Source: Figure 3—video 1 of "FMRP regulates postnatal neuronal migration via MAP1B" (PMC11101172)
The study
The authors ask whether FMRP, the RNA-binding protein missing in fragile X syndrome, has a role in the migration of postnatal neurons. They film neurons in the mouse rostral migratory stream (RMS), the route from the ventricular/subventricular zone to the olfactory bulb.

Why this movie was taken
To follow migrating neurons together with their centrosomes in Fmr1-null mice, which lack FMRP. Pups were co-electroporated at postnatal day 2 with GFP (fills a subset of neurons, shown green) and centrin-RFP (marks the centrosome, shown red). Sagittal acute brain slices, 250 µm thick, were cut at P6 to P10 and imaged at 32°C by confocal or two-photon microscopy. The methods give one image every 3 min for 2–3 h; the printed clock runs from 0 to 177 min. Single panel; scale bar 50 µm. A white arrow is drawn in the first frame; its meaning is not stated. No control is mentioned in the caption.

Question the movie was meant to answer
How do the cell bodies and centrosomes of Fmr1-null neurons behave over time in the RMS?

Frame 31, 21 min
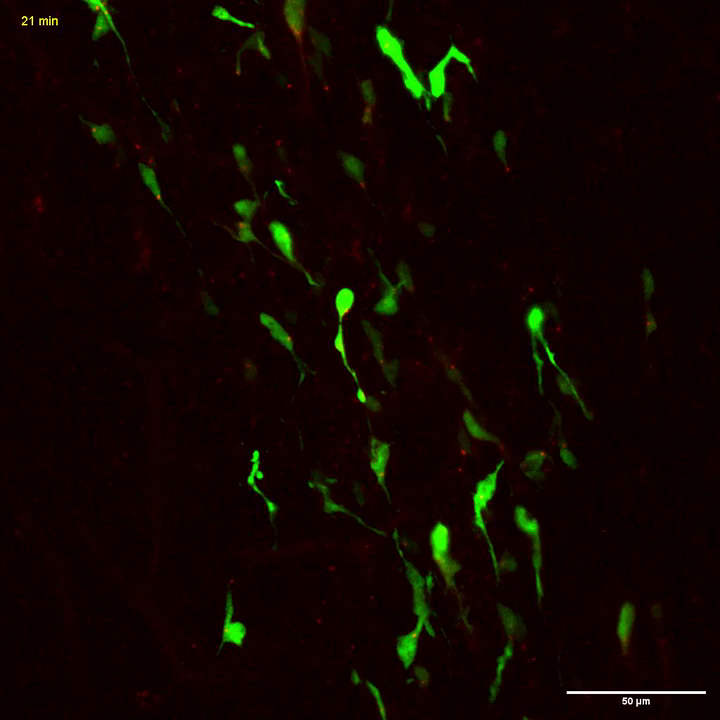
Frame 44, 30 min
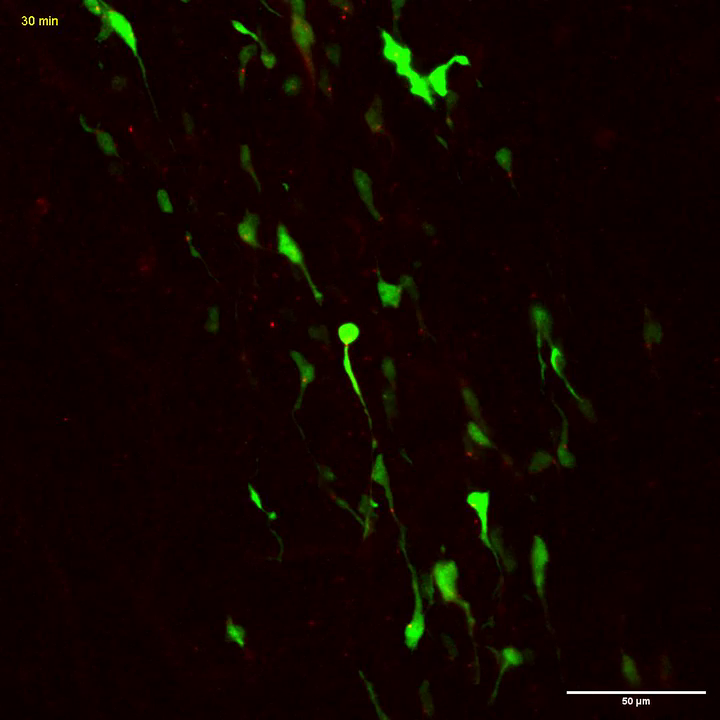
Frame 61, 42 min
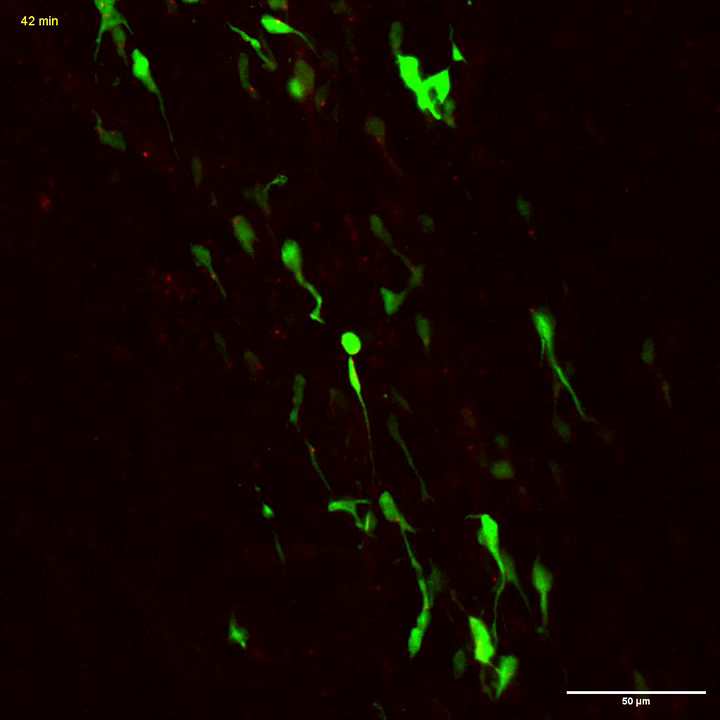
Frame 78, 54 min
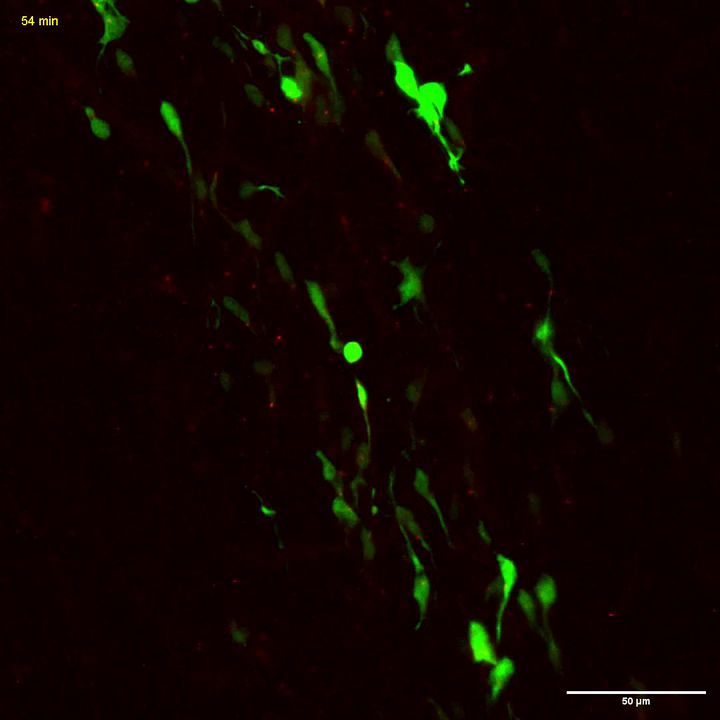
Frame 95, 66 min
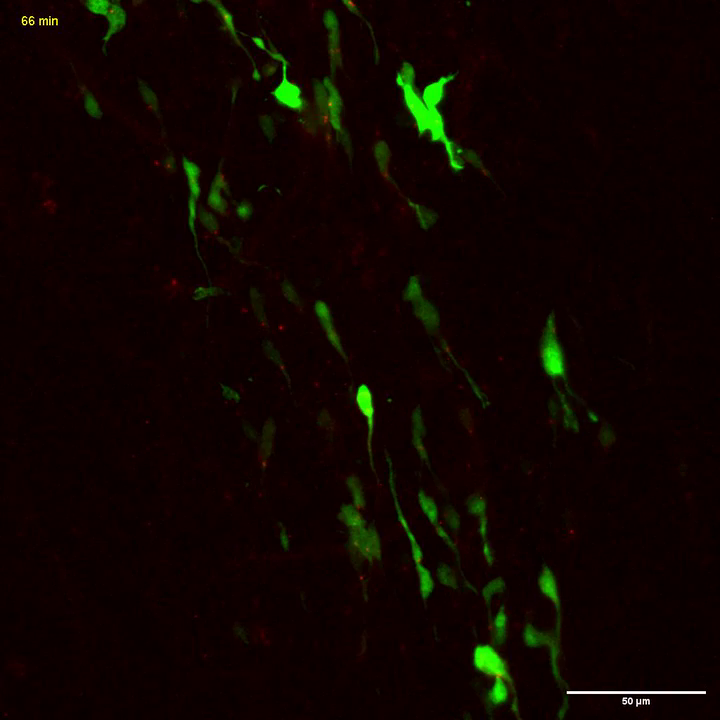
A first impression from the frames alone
Centrosome crosses the cell body and leads a full reversal of migration. Seen: the downstream process is lost, centrin-RFP moves to the upstream edge of a nearly still body by about 42 min, a new upstream process grows from 45 min and receives the centrosome by 54 min, and the body follows by about 63 min. Known: cortical interneurons can reverse in a similar way. Inference: the centrosome may act early in choosing the new direction, and loss of FMRP may make its position less stable. The movie has no control for this.

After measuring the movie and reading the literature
Centrosome changes side before neurons turn back
In one brain-slice movie lacking the fragile X protein, the centrosome of a migrating neuron moved to the back of the cell and into a new process about 20 minutes before the cell body turned back, and a second neuron showed a similar order.

No control movie carries a centrosome label (3 of 3 opened), so whether loss of FMRP matters cannot be tested here. The claim is about one neuron, with partial support from a second.

In the first neuron the event is real. Up to 27 min its centrosome lies 5 to 10 um ahead of the soma, on the olfactory bulb side. At 33 min it is 1.7 um behind, at 42 min 4.7 um behind, and at 54 min 24 um up a new process pointing upstream. The soma stays nearly in place from 33 to 54 min, then moves some 18 um upstream by 63 min. Red spots this strong are uncommon by chance.

Details change the account. The nucleus begins the crossing: it advances about 7 um past a nearly fixed centrosome, which drifts upstream only afterwards. The old leading process is still attached at 36-39 min, after the centrosome has changed side. The centrosome is in the new bud from the start. And the reversal is brief: near 81 min the centrosome appears downstream again, and the soma returns by 93 min. That return rests on a weak spot among overlapping cells.

A second neuron, found afterwards, has its centrosome and a process on the upstream side from about 6 min, while its soma stays within about 6 um until 48 min and then moves upstream to the top of the field by 87 min. Its earlier direction is not seen. The lead, about 45 min, differs from the 20 min of the first.

The order is seen; the cause is not. A cue or early protrusion could draw the centrosome. Two measurements were unhelpful: the spot survey found the centrosome ahead and behind equally often, because of wrong pairings, and the cell tracker missed the known reversal. Backward movement is also not special to the mutant: the paper's controls show 4.1% and 20.6%.

In what I read, the source paper reports directionality and centrosome speed, frequency and efficiency but not this event. The nearest opened paper describes the same sequence in cortical interneurons, and a review reports reversal turns with backward centrosome movement in RMS neuroblasts lacking cilia. This is a new instance of a known behaviour. What is left as new is the nuclear overshoot before the switch and the apparent switch back, each in one cell.

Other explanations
1. Two overlapping cells, the upstream spot belonging to the other. For: two lobes at 21-27 min. Against: one spot only, lobes merge by 33 min, spot followed image by image. About 0.1.
2. The upstream process at 51-57 min is a neighbour's. For: thin fibre nearby. Against: unbroken green link, and the soma follows the same bent path. About 0.07.
3. The return turn is another cell emerging. For: three bodies overlap at 72 min, weak spot. Against: the other body leaves separately and one body remains at 75-81 min. About 0.3.
4. The centrosome follows a cue or a nascent protrusion that comes first. Not excluded at 3-min sampling; about 0.4 to 0.5.
5. Ordinary behaviour of this stream, unrelated to FMRP. For: the paper's own controls move backward in 4.1% and 20.6% of cells. Likely; about 0.7.
6. FMRP loss makes centrosome position unstable. Untested.
7. Slice damage. Against: neighbours migrate and the cell resumes its route.
8. Drift or repeated frames. Unlikely: neighbours move independently and repeats were removed.

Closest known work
Nearest: PMC10695954 (opened by passages). Cortical interneurons in vitro: branches from the soma or swelling let the centrosome select a new leading process, the nucleus follows, the old process retracts, including polarity reversals. Same sequence. Left as new: seen in an Fmr1-null postnatal RMS neuron in a slice, preceded by nuclear overshoot, and apparently undone later.
PMC9658458 (opened by passages), a review: Matsumoto et al. found more reversal turns and more backward centrosome movement in cilium-deficient RMS neuroblasts in Matrigel. Same cell type, other mutation. The primary paper was not opened.
PMC4522564 (opened by passages): MGE cells on N-cadherin reverse often; centrosome behind the nucleus in about 30%; there it mostly stayed at the same pole during reversal, unlike here.
PMC4324876 (opened by passages): RMS neuroblast tracks in slices, no centrosome.

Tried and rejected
Blob tracking to compare upstream steps between movies failed in checks. A check gave upstream/downstream steps over 6 um of 17/21 (this movie), 4/21 (control), 12/19 (null), and tracks with 15 um or more upstream drawdown of 2, 2 and 10. It lost the target after three images, missing the known reversal, so it is not evidence either way. The spot survey could not separate front from back and was used only to pick cells to look at; of its picks, one became the second cell and one was rejected; most others were not followed by eye. Other cells near bright neurons were rejected as the target. Searches for the Yanagida and Luccardini papers did not return them.

